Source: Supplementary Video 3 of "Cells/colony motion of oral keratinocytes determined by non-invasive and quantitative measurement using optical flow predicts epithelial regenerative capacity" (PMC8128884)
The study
The authors grow first-passage (p1) keratinocytes from human oral mucosa as a 2D monolayer, film them without labels, and use an optical flow algorithm to measure how cells and colonies move. They compare standard culture with metabolic challenges (diluted medium or no feeding) before the cells are used to make engineered oral mucosa.

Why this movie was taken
It is the example of the milder no-feeding challenge, 4dNoF (four days without fresh medium; imaging began three days after the last medium change). Single panel, full-field phase contrast, ×4 objective. Grey image: unstained cells and colonies on the dish. Blue marks: displacement vectors calculated by optical flow between one frame and the next; they are not a fluorescent marker, and longer vectors mean larger apparent displacement. The protocol takes images every 8 min for 4 h (31 images); this file has 30 frames, probably one per consecutive image pair. No clock is printed. Scale bar 100 µm.

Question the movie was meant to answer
How much, and where in the field, do p1 oral keratinocytes and their colonies move after this period without feeding?

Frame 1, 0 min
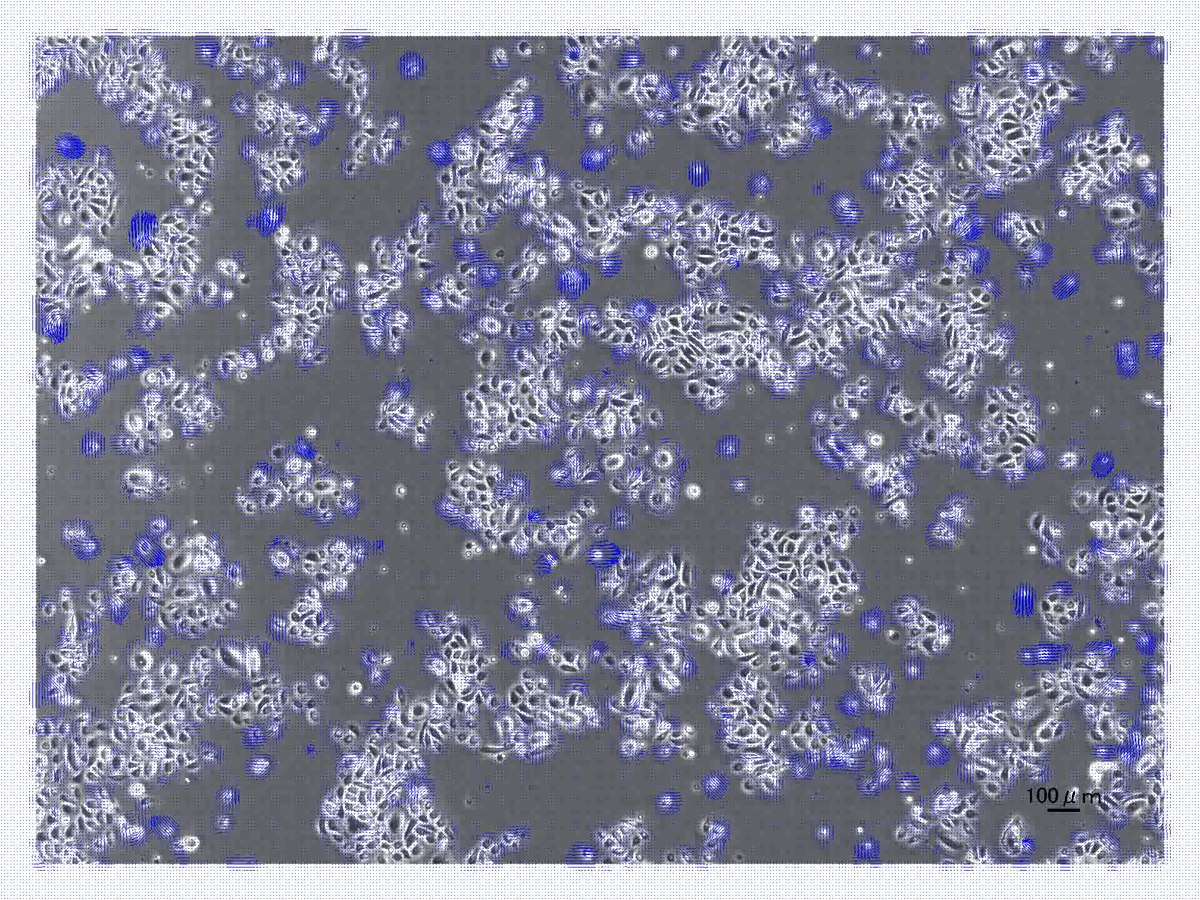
These are human oral keratinocytes at first passage, epithelial cells that divide, crawl and stick together into flat colonies on the dish. From other work, each cell pulls itself along by pushing out an actin-rich lamellipodium and gripping the substrate through integrins, while cadherin junctions and desmosomes couple it to its neighbours, so a packed colony moves as a group or barely at all. Growth factors such as EGF and a supply of glucose and amino acids sustain this motility. Here the medium has not been changed for more than three days, so the experiment asks whether cells in depleted medium still move, and where.

At the start the culture is subconfluent: islands of tightly apposed, polygonal to oval cells are separated by broad bare substrate, and single cells and small clusters lie between them. Most cells remain attached, with no sign of mass detachment, while scattered round, phase-bright cells are probably loosely attached, dividing or dying. Motility is already uneven. The longest displacement vectors sit on isolated cells, such as those beside the small colonies in the close-up, and many colony margins also move, whereas dense interiors show short vectors. This fits neighbours restraining one another, though drift of a loose cell would also give long vectors.

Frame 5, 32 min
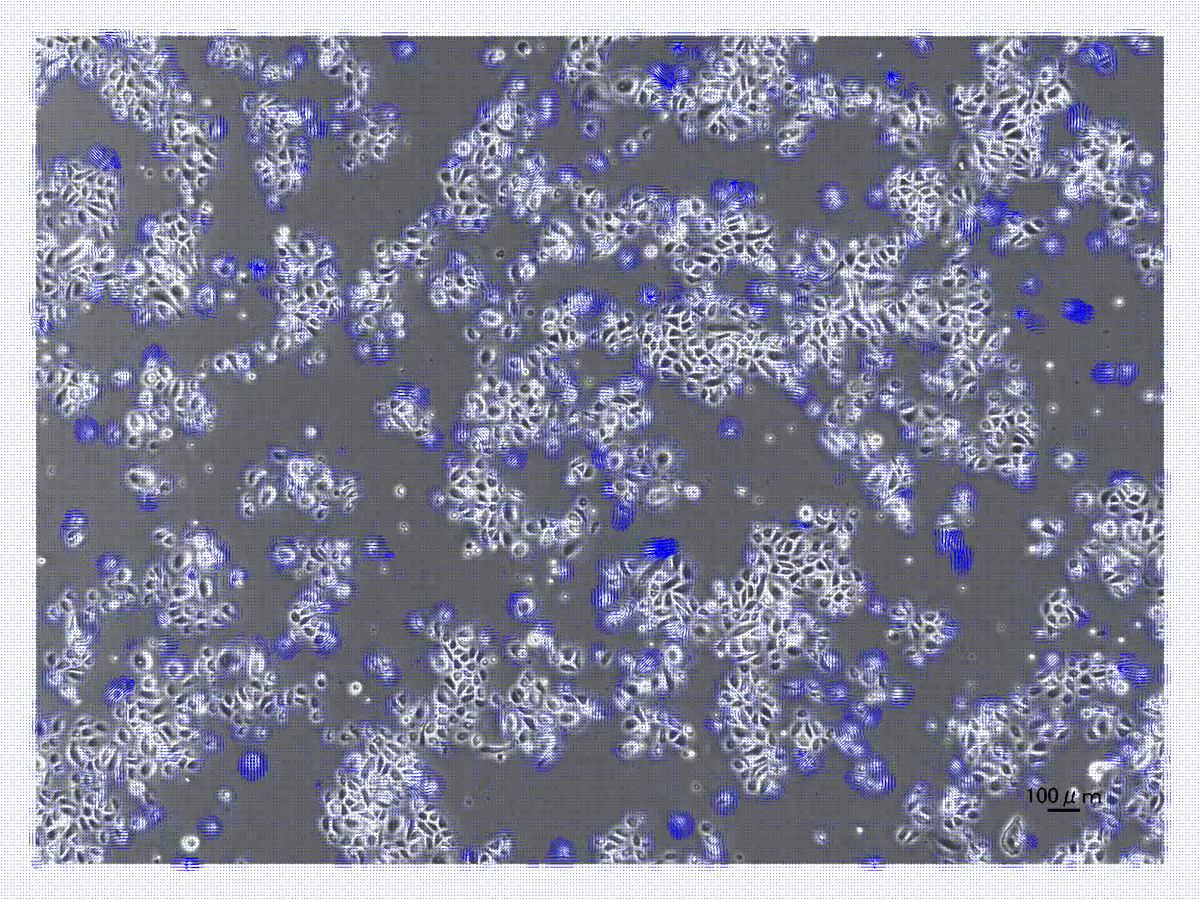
The culture stays motile over these 32 minutes, mainly through cells at low density. A single cell above one of the lower colonies advances about 180 µm along its upper edge, keeping one direction, while the round, phase-bright cells nearby stay in place. That argues against medium flow and against my earlier drift explanation for this cell; it is probably crawling, with its actin polarity held steady although no lamellipodium is resolved here.

Another lone cell above the upper colony crosses bare substrate and reaches neighbours at the margin, where its vectors shorten, perhaps because contact suppresses protrusion. In contrast, a small cluster in the open lengthens and its outer cell begins to separate, so contacts there appear to be loosening. The packed colonies keep their outlines and internal arrangement, consistent with junctional restraint. Depleted medium has therefore not stopped migration, although this movie alone cannot show whether it has slowed it.

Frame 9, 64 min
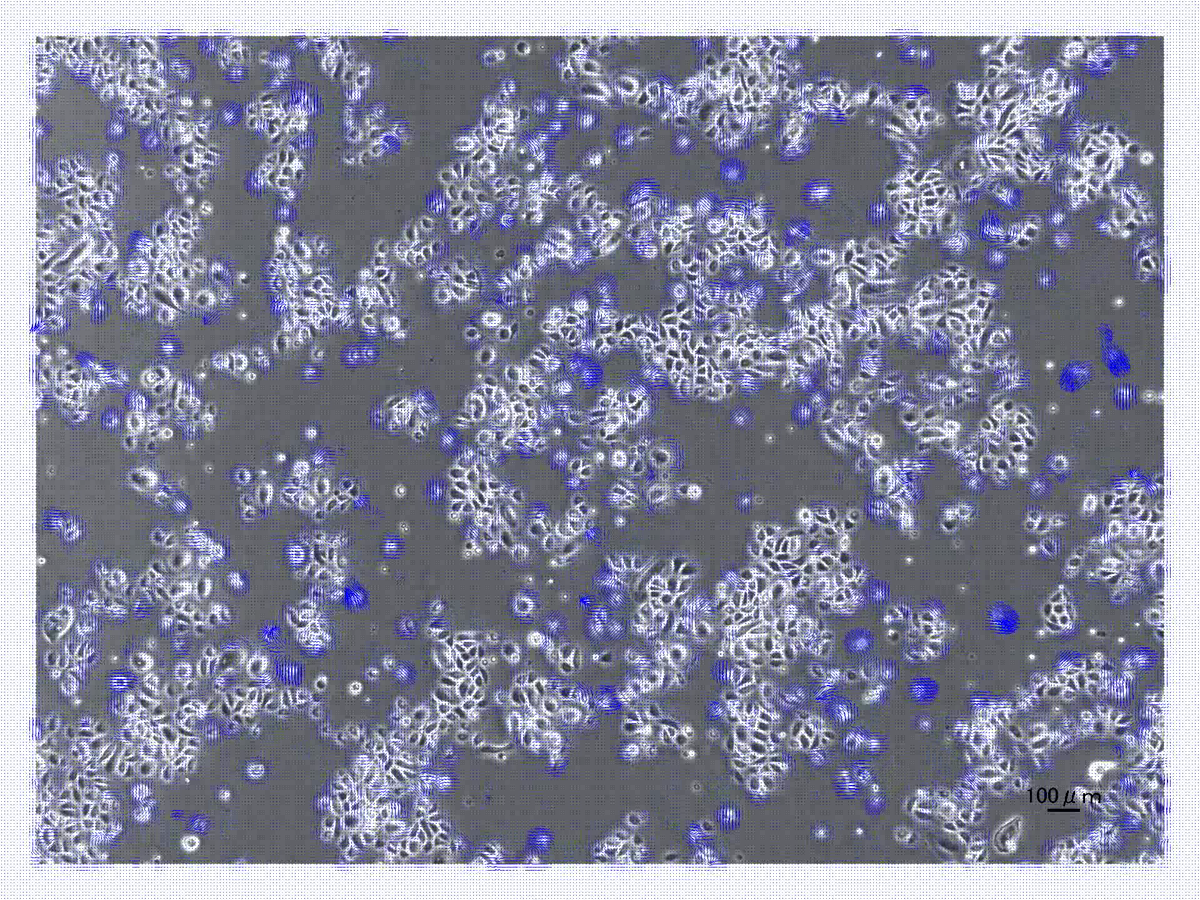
The outer cell of the small cluster in the open has now broken free, confirming that its contacts were loosening. It travels steadily away across bare substrate for several cell widths while its former partners stay behind, so its front-rear polarity probably outlasts the loss of junctions. By the scale bar it covers more than 200 µm in about half an hour, unusually fast for a human keratinocyte if the timing is right.

Nearby, at the sparse edge of the field, one lone cell moves toward the margin of the culture while a neighbour moves the opposite way past it. Medium flow could not drive both, so active crawling is the better explanation. The cell skirting the lower colony does the reverse of the escaper: it slows as it enters the gap beside the next colony, then its long vectors vanish, consistent with contact restraining protrusion. Packed colonies still hold their shape, so movement remains concentrated in cells with free edges, despite depleted medium.

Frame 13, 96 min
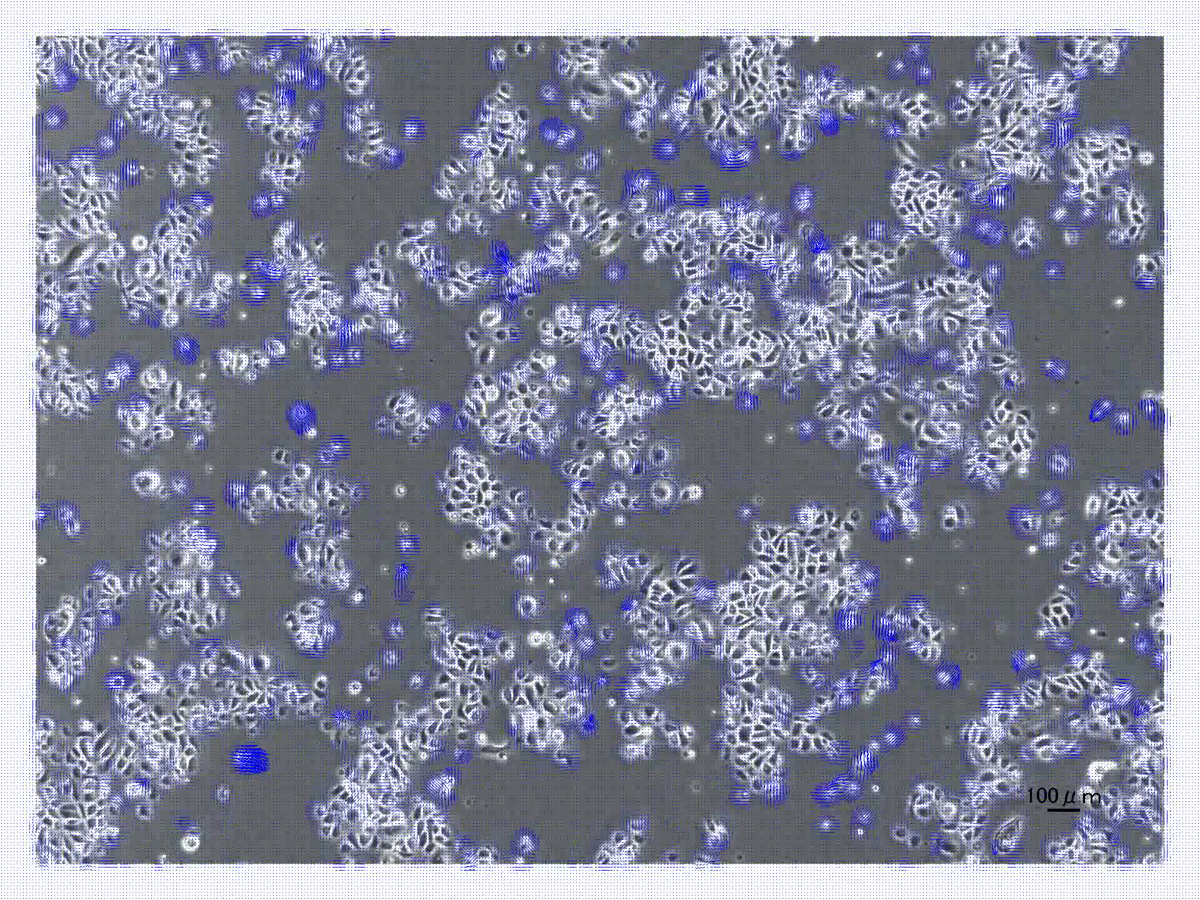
Cells keep leaving colony margins in the depleted medium, while the dense colonies hold their arrangement. From the short string of cells below the upper-left colony, one cell peels off and crosses about 170 µm of bare substrate in 16 min, stopping beside a round, phase-bright cell that never moves, short of the small colony beyond. General flow is therefore unlikely. At this speed, however, the timing may be off or the cell only weakly gripping, so crawling is less secure than I stated earlier.

The cell that broke out of the open cluster slows before it has joined anything. It passes by the nearest small colony, turns toward the larger colony below, and in the last 16 min moves at only about 3 µm/min, less than half its earlier pace, so a migrant's protrusion can apparently weaken without contact.

Long vectors do not always mean travel. One rounded lone cell near the lower-left colonies gains much longer vectors yet stays almost where it was at 64 min, so it is probably changing shape or shuttling back and forth. At the sparse edge, the cells that were passing each other now lie in a loose group. Tightly packed neighbours barely rearrange, still consistent with junctional restraint.

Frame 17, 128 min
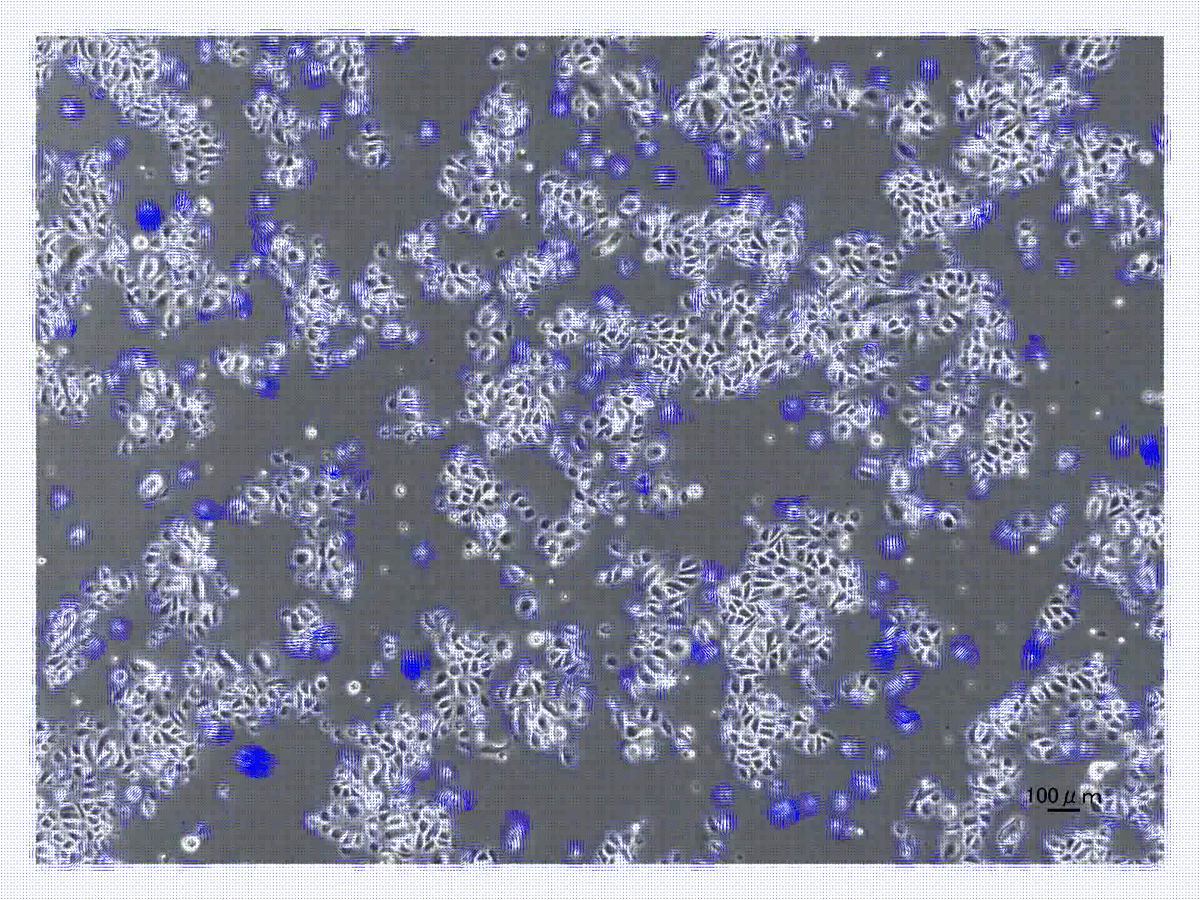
Contact now appears to be halting migrants and returning them to colonies. The cell that had paused short of the small left-hand colony crosses the remaining gap in about 16 min, passes the unmoving round, phase-bright cell, and meets the colony edge. By 120 min it is no longer separate and its long vectors have gone. It probably stopped protruding on contact and may be forming cadherin junctions, though these are not visible. The disordered vectors at contact may include tracking error, so they do not measure its speed.

Above it, a cell leaves the lower tip of one cluster and reaches the next, ending in a short chain on that colony's edge. Farther left, a lone cell travels about 150 µm toward another colony. The lower-left cell again has long vectors but almost no net travel, supporting shape change or shuttling. Packed interiors keep their arrangement, so motility in depleted medium includes local exchange between colonies, not just dispersal.

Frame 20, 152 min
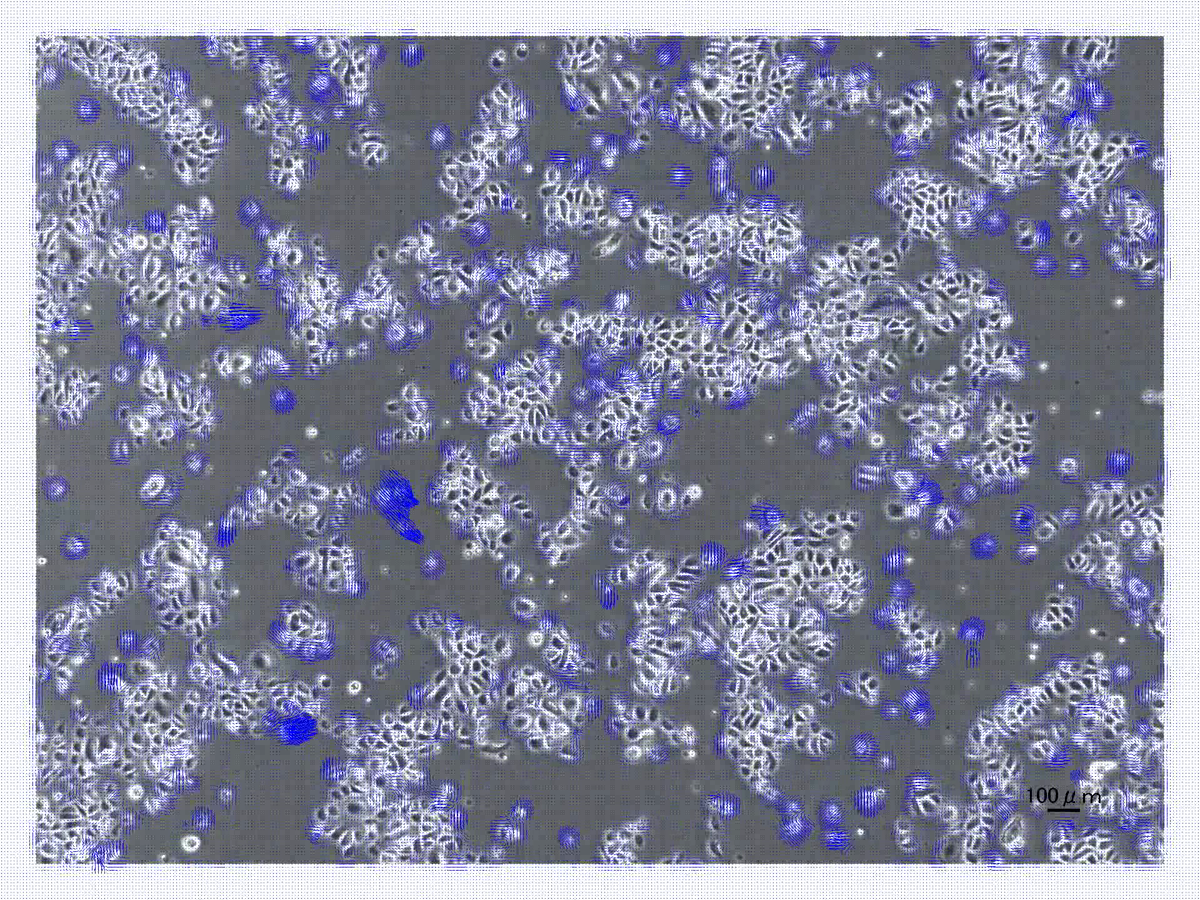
Cells keep entering and leaving colony edges. At the free tip of the left-hand colony, a cell is off the margin by 136 min and heads across the gap toward the ring-shaped colony, without clear contact by 152 min. It probably lost its last junctions at the tip and extended its front onto bare substrate. The smaller patch of vectors behind it at 144 min lies where it had just been, so it is better read as the trail of the same cell than as a second migrant. Dense overlapping vectors hide its outline, so its speed is unreliable.

The lower-left cell I thought was shuttling now makes real headway: it travels about 170 µm in 24 min on a steady course to the underside of the neighbouring colony, probably having established stable polarity. Debris and a round cell in the same open space do not travel with it, so flow is unlikely. Another lone cell moves some 80 µm down to a colony flank, where its vectors shorten, consistent with contact restraint. Packed interiors barely rearrange, so depleted medium still permits edge-based exchange.

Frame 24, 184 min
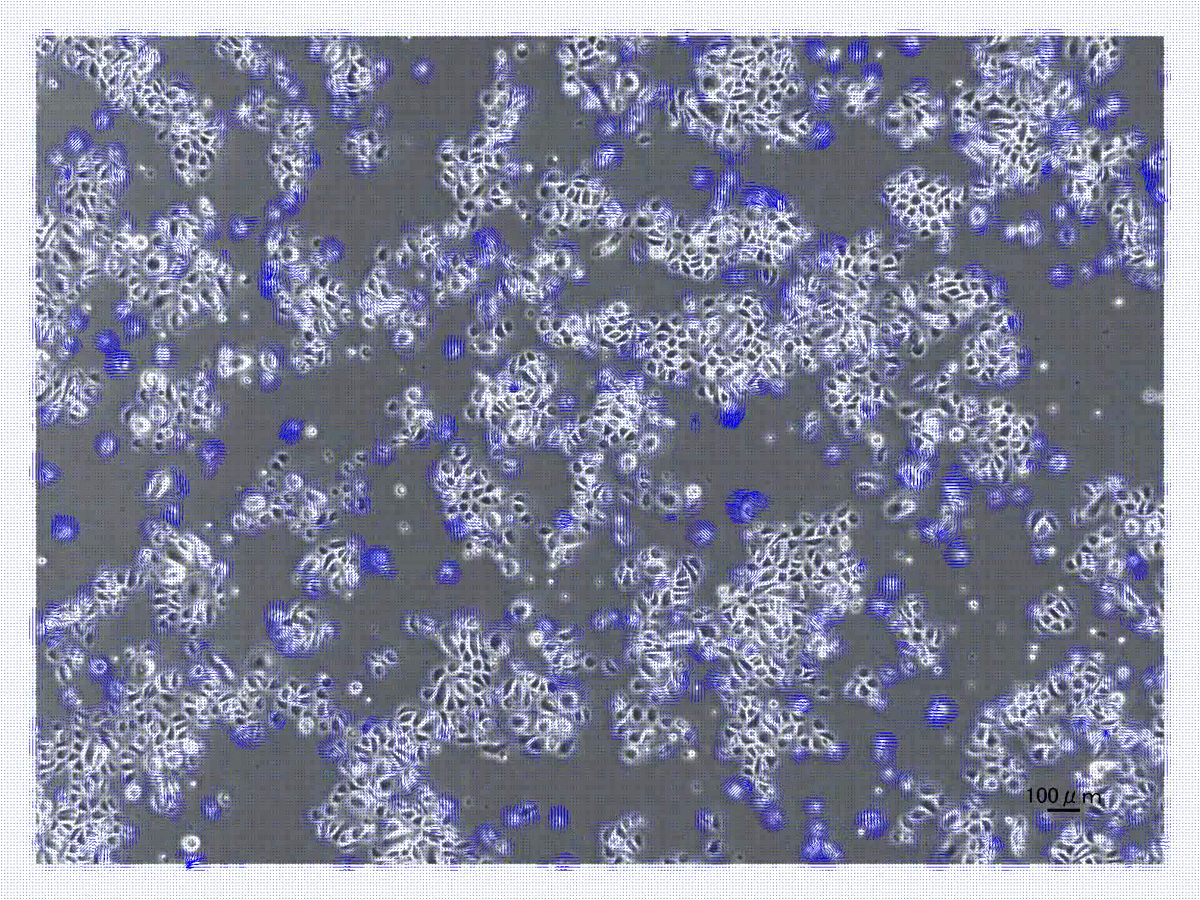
Migrants reach colonies, and not always the one they first headed toward, but reaching an edge is not the same as rejoining. The cell between the left-hand and ring-shaped colonies never reaches the ring. It slides past the round, phase-bright cell, turns, and travels about 150 µm to the flank of the small colony below, where its vectors shorten by 184 min. Its front has probably been re-formed in a new direction, with contact then damping protrusion, although loose attachment could also let it swing off course. It still lies on the flank as a distinct cell, so no lasting adhesion is shown.

Its vectors also lengthen and shorten abruptly beside the stationary cell, so they do not measure its speed.

The lower-left cell has docked under the colony it was approaching. Its long vectors are gone by 160 min and it stays put to 184 min, but as a rounded, phase-bright cell that has not flattened into the sheet. Stopping therefore comes before any visible integration. Lone cells also gather on the upper central colony's margin, while packed interiors still barely rearrange. After more than three days without feeding, edge-based motility persists.

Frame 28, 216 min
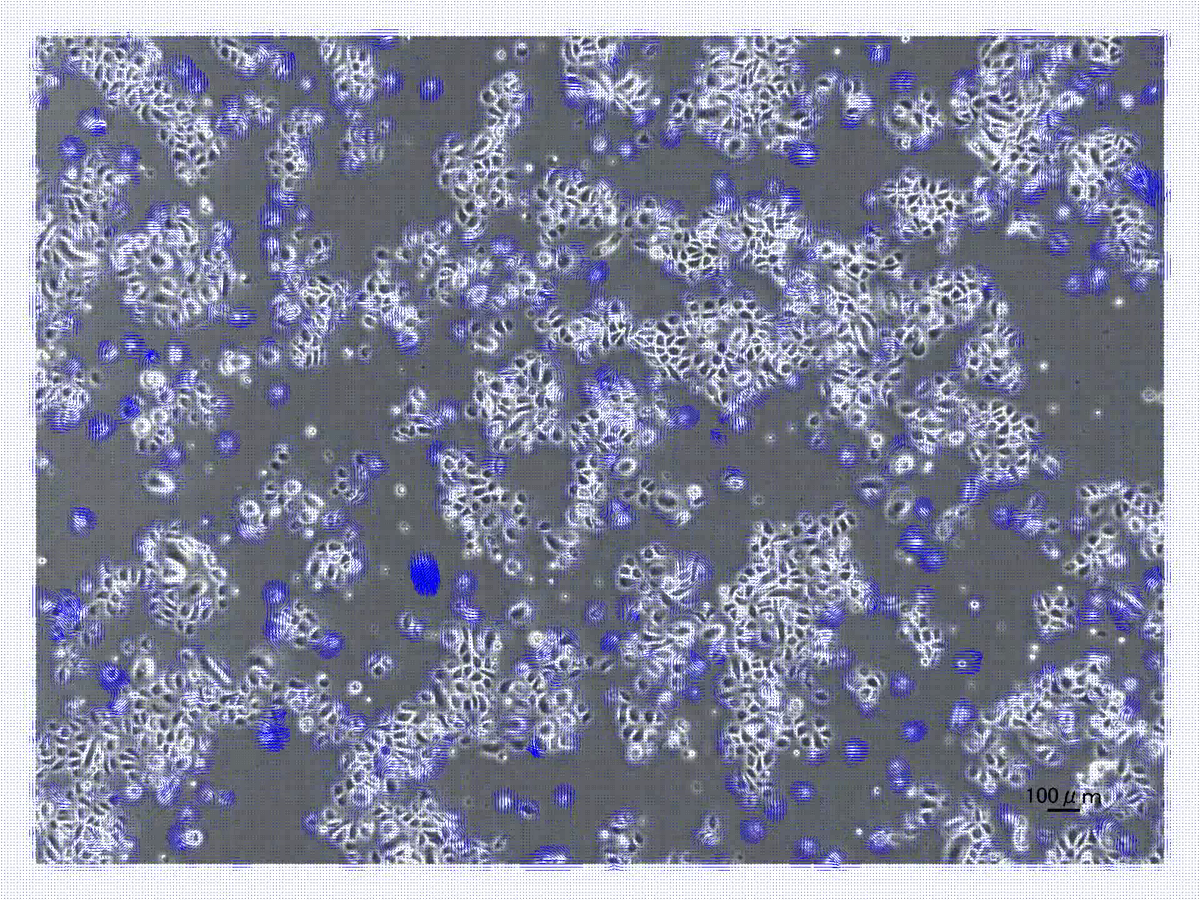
Contact with a colony can be brief. The cell that reached the flank of the small left-hand colony at 184 min is probably the one that moves off again by 192 min: it leaves from the same spot, travels sideways over bare substrate, then turns toward the large lower-middle colony. It covers roughly 150 µm by 216 min without reaching it. Touching neighbours for less than about 16 min was evidently not enough to anchor it, so strong junctions had probably not formed. The nearby round, phase-bright cell does not move, so flow is again unlikely. Its front has probably been rebuilt on a new side, though its outline is hidden by smeared, briefly split vectors that probably exaggerate its speed.

The lone cell above the lower right-central colony moves about 90 µm and its long vectors fade by 216 min, while it still lies in the open. I leaned too heavily on contact as the brake: polarity can apparently also lapse spontaneously. Cells gathered on the upper central colony carry shorter vectors than at 184 min but still shift at the margin, so they are held only partly. Packed interiors keep their arrangement.

